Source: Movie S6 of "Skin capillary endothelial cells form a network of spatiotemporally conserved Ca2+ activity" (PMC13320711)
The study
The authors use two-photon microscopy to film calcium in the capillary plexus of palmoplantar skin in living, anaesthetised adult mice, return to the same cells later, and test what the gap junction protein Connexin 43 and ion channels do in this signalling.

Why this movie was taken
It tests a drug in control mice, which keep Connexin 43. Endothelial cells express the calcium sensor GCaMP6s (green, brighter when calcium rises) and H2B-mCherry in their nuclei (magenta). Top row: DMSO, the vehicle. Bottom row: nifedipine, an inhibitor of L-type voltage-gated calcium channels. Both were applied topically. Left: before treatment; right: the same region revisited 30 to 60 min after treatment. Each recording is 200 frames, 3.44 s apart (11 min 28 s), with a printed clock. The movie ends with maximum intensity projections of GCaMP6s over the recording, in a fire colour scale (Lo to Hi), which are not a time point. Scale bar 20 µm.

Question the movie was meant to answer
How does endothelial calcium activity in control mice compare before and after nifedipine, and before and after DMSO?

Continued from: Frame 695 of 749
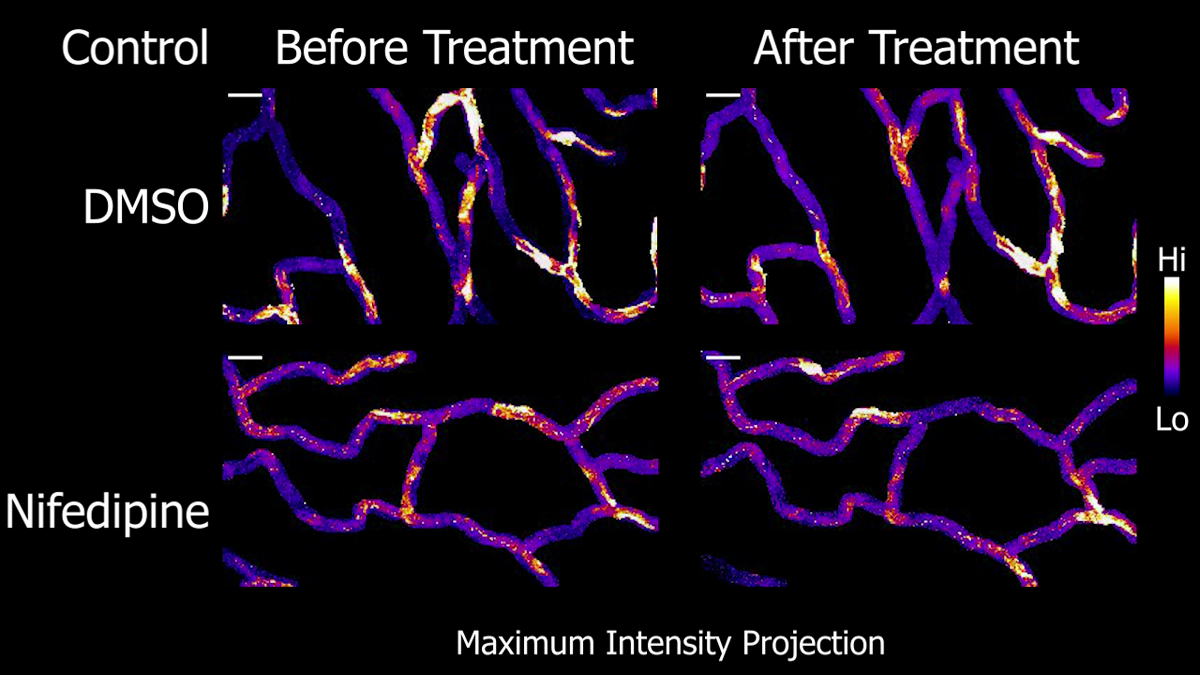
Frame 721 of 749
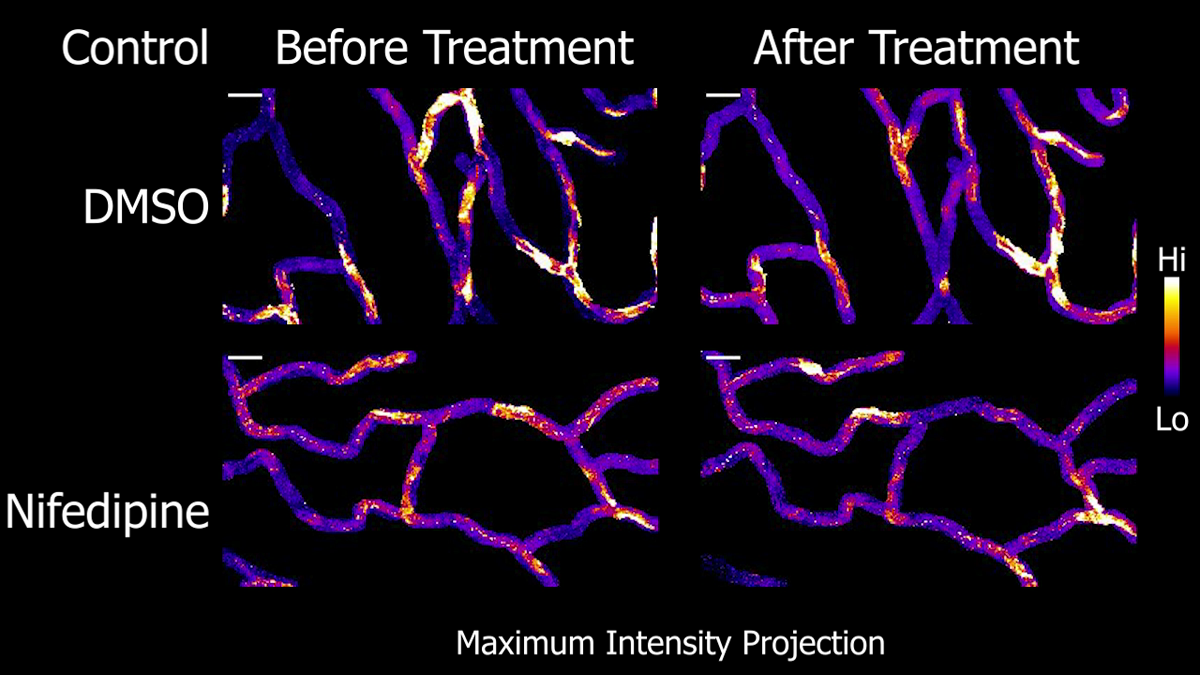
The endothelial cells show no new calcium event, because the projections are a fixed summary and now stand alone, so high peaks still stand after both nifedipine and DMSO.

Other work leaves the role of L-type channels in capillaries open. L-type currents have been recorded in bovine adrenal capillary endothelium, whereas no voltage-gated calcium current could be recorded in mouse brain microvascular endothelium (PMC13405336). Brain capillary endothelial cells also have TRPV4 entry channels (PMC6117155). In these skin capillaries, store release and such other routes probably carry most of the activity, leaving little for nifedipine to remove, though the movie cannot show that the topical drug reached an effective dose. Since these mice are the controls that keep Connexin 43, the result is best read as a baseline. In the companion recording from Connexin 43-deficient mice, endothelial GCaMP6s is clearly lower after nifedipine but not after DMSO. This suggests that topical dosing can act and that L-type entry matters more when coupling is lost, although regions and animals differ.

At the right-hand branch point before DMSO, high signal outlines a dimmer centre, probably endothelium around a lumen or cytoplasm around a nucleus, rather than a separate quiet cell.

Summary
Capillary endothelial cells fire individual calcium transients, probably by releasing and refilling internal stores, with longer rises needing entry from outside. At 00:00 calcium was mosaic, and it stayed so as brief spikes, repeat firing and plateaus of a minute or more reshuffled which cells were high. Neighbours sometimes fired in sequence. Before DMSO, cells around the right-hand branch point were recruited one after another from 05:19 to 05:33, then fell quiet individually. Before nifedipine, calcium stepped down the cross-link from 06:14 to its foot at 06:39, and a similar downward sequence occurred after the drug at 04:21–04:31. Connexin 43 could assist such spread, but staggered independent firing or a shared flow stimulus also fits. After nifedipine, a cell in the uppermost vessel held high calcium from 03:29 to about 04:52 and fired again at 05:02–05:16, and a near-quiet spell at 10:53 ended with flares by 11:17–11:24. Live recording ended at 11:24. The projections show high peaks confined to certain cells in all four recordings, with turnover of active sites under both treatments.

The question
Endothelial calcium activity persists after nifedipine and after DMSO, with some sites stronger and others weaker in each. After nifedipine, the right-hand junction, lower branch and the upper-vessel cell near the cross-link still reach high peaks, while the cross-link, upper right branch and vessel beyond the cross-link peak lower. The loop and inner vessel decline similarly after DMSO. Over the whole recording, the share of vessel area and time with GCaMP6s more than doubled from its resting level went from about 16% to 10% with DMSO and from about 6% to 5% with nifedipine, so nifedipine removed no more activity than vehicle did. The movie therefore answers clearly against abolition of activity, but one region per treatment cannot exclude a modest effect. In the companion recording from Connexin 43-deficient mice, nifedipine clearly lowers the signal while DMSO does not, so the topical drug can probably act, although dose here is unverified. Live frames 251 and 337 and projection frame 721 show this best. Saturated peaks and the brighter, noisier display after nifedipine limit comparison of heights.

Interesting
1. Some branch-point cells stay active across sessions, notably at the right-hand sites in both regions. Local flow or stable differences in store release could favour firing. I am fairly sure of the persistence, unsure of the cause or whether branch points are truly enriched. Test by mapping events over days with flow measurements, then altering flow or deleting Piezo1.

2. Peaks can follow one wall while the opposite wall stays low, so cells sharing a circumference may be weakly coupled or differ in excitability. I am moderately sure; optical sectioning could contribute. Test with labelled cell borders, volumetric imaging and uncaging of IP3 in single cells.

3. A plateau of about 85 s occurred under nifedipine, while other cells spiked briefly. Plateaus as long or longer occurred without it, as in the side branch (04:38 to about 06:25) and the loop's right shoulder (05:33 to about 07:30) before DMSO. Store-operated or TRP entry might sustain them. The plateaus are clear, the route a guess. Test by blocking Orai or TRP channels and measuring durations, with a positive control for nifedipine in arteriolar muscle.

